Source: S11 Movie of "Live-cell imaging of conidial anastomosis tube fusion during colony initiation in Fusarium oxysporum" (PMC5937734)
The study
The authors grow microconidia (asexual spores) of the plant-pathogenic fungus Fusarium oxysporum f. sp. lycopersici in liquid medium in glass-bottomed chambers. They use live-cell imaging to study conidial anastomosis tubes (CATs), cell protrusions distinct from germ tubes through which spores and young germlings can join, and to follow the organelles inside the cells.

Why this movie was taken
It is part of the organelle imaging. The strain is presumably wild type 4287, the default in the paper. Mitochondria are stained with Mitotracker Red (red); the single panel overlays confocal red fluorescence on grey brightfield, which shows the spores and tubes. Germlings were incubated for 12 h at room temperature in 1% potato dextrose broth with 25 mM NaNO3. The caption gives one image every 3 min over 38 min. The clock starts at 00:00:00; the last frame is black with an invalid negative time, and the file's 18 frames exceed what the stated timing predicts, so the real end time is unsure. Scale bar 25 µm.

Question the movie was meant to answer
How are mitochondria arranged in germlings and at the CAT connections between them, and what, if anything, changes over time?

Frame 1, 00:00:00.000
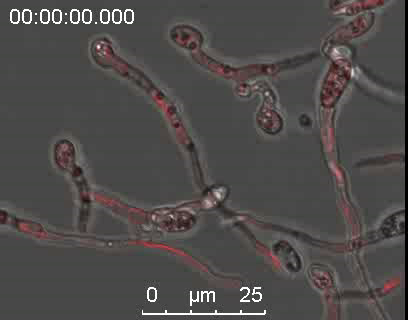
These are young *Fusarium oxysporum* colonies: microconidia that have germinated and extended germ tubes, some now touching or crossing their neighbours. In this and other fungi, CATs are specialised protrusions, usually shorter and thinner than germ tubes, that grow toward a partner and fuse with it, making the cytoplasm continuous so that organelles and nutrients can be shared. Mitotracker Red accumulates in mitochondria largely through their membrane potential, so its signal reports where energised mitochondria lie. The movie asks how they are arranged and whether they move, particularly through CATs.

At the start, most germlings hold mitochondria in both spore and tube. In the spores the stain is patchy around rounded, unstained bodies, probably vacuoles or lipid droplets; in the tubes it forms elongated stretches, strongest along the middle of one slender hypha and weak at its tip. Individual mitochondria are not resolved. One small spore sends a short, curled process toward a neighbour's germ tube, a good CAT candidate. The process ends at a small, faintly stained round body lying against that tube, while its own neck shows little stain. The neighbour's tube is clearly stained on both sides of the contact, so both cells carry the same dye and its presence alone cannot show exchange. A single image cannot separate fusion from contact or overlap. One spore beside a stained tube end has almost no signal; it may be inactive or poorly loaded, while dim tube segments may partly lie outside the confocal plane.

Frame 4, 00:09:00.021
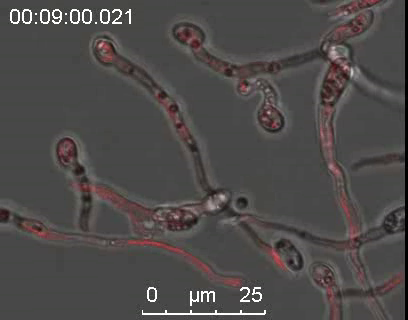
The colony is still growing at its tips, with mitochondria staying close behind. The clearest case is the stained hypha that met the germ tube of the neighbouring small spore: its end now lies about 3 µm beyond that tube, so it has grown across it rather than stopping to fuse. Mitochondria fill the new length, presumably carried forward along the cytoskeleton or with the cytoplasm as the tip extends. The hypha alongside the unstained spore advances only slightly, and that spore stays dark. In the long slender hypha, signal strengthens toward the tip with little elongation, so mitochondria may be accumulating there, though a small focus shift could contribute.

In the hypha that runs down from the large spore, the stain just past the bend weakens while stain farther along, including the part beyond the crossing, grows stronger. Mitochondria may be moving away from the spore, or different stretches may be coming into focus.

In the CAT candidate, stain in the round body tightens into a compact bright spot without a lasting rise in its total signal, so rearrangement fits better than arrival. Stain from the neighbour's germ tube reaches toward the body, whereas most of the curled neck is unstained. The body may therefore belong to the neighbour, as a short peg meeting the process, and fusion remains unproven.

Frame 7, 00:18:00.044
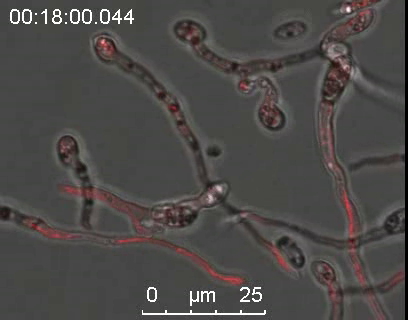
Mitochondria are now lining up into longer files in the growing hyphae. In the hypha that runs down from the large spore and crosses another tube, faint signal sharpens into a strong thread by 12 min, then continues through the crossing, where stain beyond it roughly doubles between 9 and 18 min. Nearby spores do not brighten in parallel, so general dye loading is unlikely. Mitochondria are probably moving or fusing end to end along the hyphal axis, although a thread rising into the confocal plane would look similar. The slender hypha likewise fills toward its tip and farther back while elongating little.

The hypha that crossed the small spore's tube advances another 2–3 µm, about 0.3 µm per minute, with mitochondria reaching its tip. The hypha beside the dark spore slides past it by roughly 1 µm and transfers no visible signal, which argues against an open connection there.

In the CAT candidate, stain begins to leave the spore and enter the base of the curled neck, while the part nearest the round body stays unstained. A short stalk, faintly stained at 15–18 min, joins that body to the neighbour's germ tube, so the body is more likely the neighbour's own peg than the tip of the process. The neighbour's tube is fading, perhaps through focus or bleaching, and nothing yet shows exchange between the cells.

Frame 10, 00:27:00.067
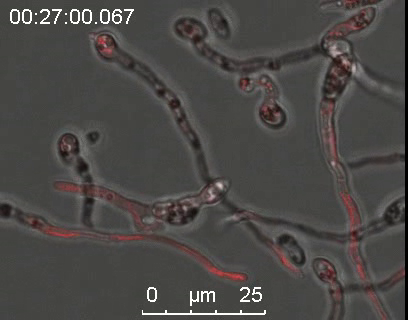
Mitochondria are spreading through the older hypha and keeping up with the growing tips. In the hypha that runs down from the large spore, the tight thread of 18 min widens until stain covers most of the hyphal width. Mitochondria may be unbundling or branching, though a shift in height within the confocal section could contribute. That stretch still ends abruptly just beyond a faint cross-line that may be a septum; weaker stain resumes nearer the spore, leaving a nearly empty gap at the bend.

The hypha that crossed the small spore's tube slows to about 1 µm in 9 min, its tip now rounded and stained to the end. Beside the dark spore, the other hypha gains about 1 µm while its mitochondria close much of the gap to the apex; the spore stays dark.

In the CAT candidate, stain climbs the curled neck from the spore, reaching its bend as dots by 27 min. The front has covered roughly 4 µm in 15 min, so mitochondria are probably travelling out along the process. A dim gap still separates them from the round body. The neighbour's germ tube has lost most of its stain, with no matching gain in the body, so no exchange is shown. The upper-left germling has put out a thin process opposite its germ tube, first visible at 24 min and about 1.5 µm long at 27 min.

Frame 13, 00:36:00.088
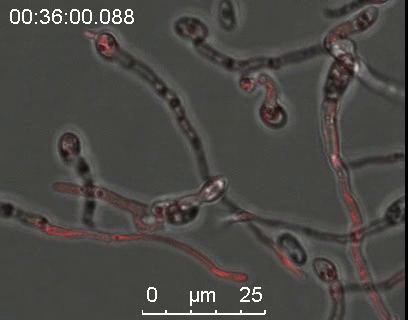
Mitochondria now form a file along the CAT candidate: the separate stained dots in its neck give way to a nearly continuous thread by 33 min, still present at 36 min. They are probably aligning along the cytoskeleton or fusing end to end. At 36 min the stain in the round body also stretches into a bar pointing at the neck, leaving only a narrow dim break between the two. Because the body sits on a stalk from the neighbour's germ tube, this break may mark the junction between two cells. The germ tube itself has nearly faded, and no transfer into it is visible.

The upper-left germling's process is now thin, stained and about 2.4 µm long, so mitochondria enter early; whether it will be a CAT or a second germ tube is unclear.

In the large spore's hypha, mitochondria gather briefly at the bend while a thin thread beyond it reaches back toward the spore, narrowing the unstained gap around the possible septum. No passage across it is resolved. The established hyphal tips extend 0.5 µm or less, so organelle rearrangement now outpaces their growth.

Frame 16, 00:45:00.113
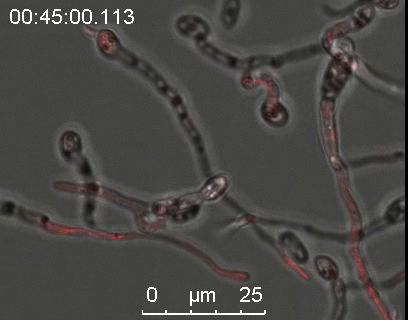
Mitochondria now form a bridge within the CAT candidate. The narrow break that remained at 36 min is spanned by a thin thread at 39 min, which strengthens by 42–45 min and runs from the curled neck into the round body. The two parts are probably continuous. Since a short stalk joins the body to the neighbour's germ tube, the body is probably the neighbour's peg, and the thread then suggests mitochondria from the spore passing through a fused CAT. If instead the body is the process's own swollen tip, the thread stays within one cell. The germ tube has lost nearly all its earlier stain, through focus, bleaching or redistribution, and none is seen arriving from the process.

Elsewhere, the mitochondrial cluster at the large hypha's bend disperses by 39 min, and signal strengthens farther down. The slender hypha dims toward its tip, through redistribution, bleaching or focus. The hypha beside the dark spore gains roughly 1 µm, with mitochondria drawn into a file almost to its apex; the hypha that crossed the small spore's tube has essentially stopped. The upper-left germling's new process continues to lengthen, to about 3.4 µm.

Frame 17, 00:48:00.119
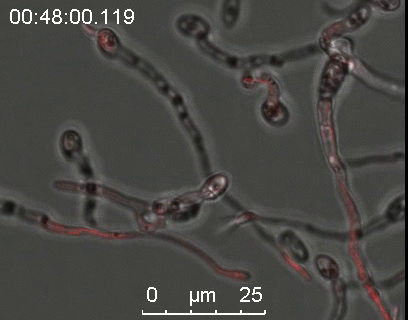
Mitochondria hold their bridge in the CAT candidate through a fourth consecutive image. The thread now runs straighter from the bend of the neck into the round body, where the stain condenses into a short bar, while signal in the neck near the spore becomes more diffuse. This persistence makes chance overlap less likely and favours a continuous passage, probably with a mitochondrion stretched along the cytoskeleton. The stalk to the neighbour's germ tube is still plain in brightfield but now carries no stain above its surroundings. A fused peg remains the better reading of the body, and delivery into the partner's tube is unproven.

Beside the dark spore, the hypha gains about 0.5 µm and its newest apex is dimmer than the file behind, so growth may have briefly outrun the mitochondria. The hypha that crossed the small spore's tube stays stalled, whereas the upper-left germling's process reaches about 4 µm. In the large spore's hypha, mitochondria below the possible septum shift toward one side, perhaps displaced by a vacuole or slightly refocused.

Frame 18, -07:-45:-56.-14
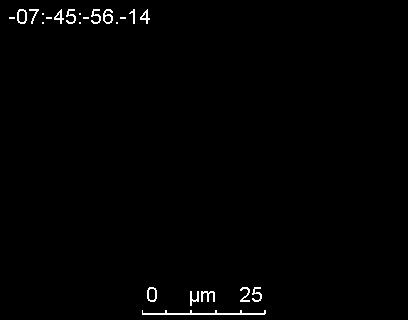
This frame says nothing about the germlings: brightfield and Mitotracker signal vanish together and the clock is invalid, so it is an empty frame, not a loss of mitochondrial membrane potential or cell death. The biological record ends at 48 min.

Up to then, the mitochondria formed a changing network of threads and files along the hyphal axis, extending close to the growing tips and rearranging within minutes even where elongation had nearly stopped. In the CAT candidate, stain climbed from the spore into the curled neck between about 12 and 27 min, then joined the round body as a thread from 39 min. That supports continuity between those two parts, and movement or end-to-end fusion of mitochondria probably built the thread. The body sits on a stalk from the neighbour's germ tube, so it is probably the neighbour's peg. That tube began stained with the same dye and faded, and no stain was seen entering it from the process. The movie therefore shows mitochondria occupying a probable CAT and perhaps crossing its junction, but not their delivery into the partner's tube.

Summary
Germinated conidia build a colony by tip growth, and some probably connect through CATs. Energised mitochondria supply the tubes and lie mostly as files along their long axis. The hypha that met the small spore's tube at 0 min crossed it within 9 min, kept growing to about 27 min, then nearly stopped with mitochondria still at its tip. The hypha beside the dark spore crept past throughout, its mitochondria following. In the large spore's hypha, a thread sharpened by 12 min as stain also built up beyond the crossing; it widened by 27 min, and a cluster at the bend at 36 min dispersed by 39 min.

In the CAT candidate, the round body held stain from the start, and a short stalk joined it to the neighbour's germ tube. Stain climbed the curled neck from the spore between about 12 and 27 min, formed a file by 33 min, and joined the body as a thread from 39 to 48 min. Movement or end-to-end fusion of mitochondria probably built it. Meanwhile the neighbour's germ tube, clearly stained at first, lost most of its signal by 27 min. The readable clock runs to 48 min, beyond the caption's 38.

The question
Partly answered. In germlings, mitochondria are patchy around unstained bodies in spores and form elongated files in tubes, often reaching the apex (18 and 36 min). They rearrange within minutes, even where growth has slowed. At the best CAT candidate they change from a stained body and spore separated by an empty neck (0–9 min) to a neck file (33–36 min) and then a thread into the body (39–48 min). This shows mitochondria occupying the process and supports continuity with the body, which is probably the neighbour's peg. If so, the thread suggests mitochondria crossing a fused CAT. Passage into the germ tube is not shown: both cells carried the same dye, so the origin of any mitochondrion cannot be told. In mammalian cells such dyes can also pass between cells without mitochondria [PMC10917768]. The black last frame adds nothing.

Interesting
1. The upper-left spore grows a thin, stained process opposite its germ tube, from first sight at 24 min to about 4 µm at 48 min. The spore may be supplying mitochondria to a second growth site. The outgrowth is certain; redirection from the older tube is a weak guess, because that tube had already faded before the process appeared and tubes of other germlings faded similarly. Test with z-stacks, a matrix-targeted fluorescent protein and longer imaging to see whether it becomes a CAT.

2. Germlings lose stain unequally. The CAT candidate's neighbour and the small spore that was crossed keep little by 48 min, in spore as well as tube, while the older part of the slender hypha does not dim and the hypha beside the dark spore keeps most of its stain. Uniform bleaching cannot explain this; some cells may lower their mitochondrial potential, or leave the confocal plane as focus drifts. Confidence is low. Compare potential-independent and potential-sensitive markers in z-stacks.

3. One hypha crosses a germ tube without visibly fusing, although a nearby short process stays at its contact and meets a stalked body there. Fusion competence may belong to particular protrusions or stages, or the crossing tubes may lie at different heights. Confidence is low. Test with 3D imaging, differently labelled strains mixed together, and fusion-signalling mutants.

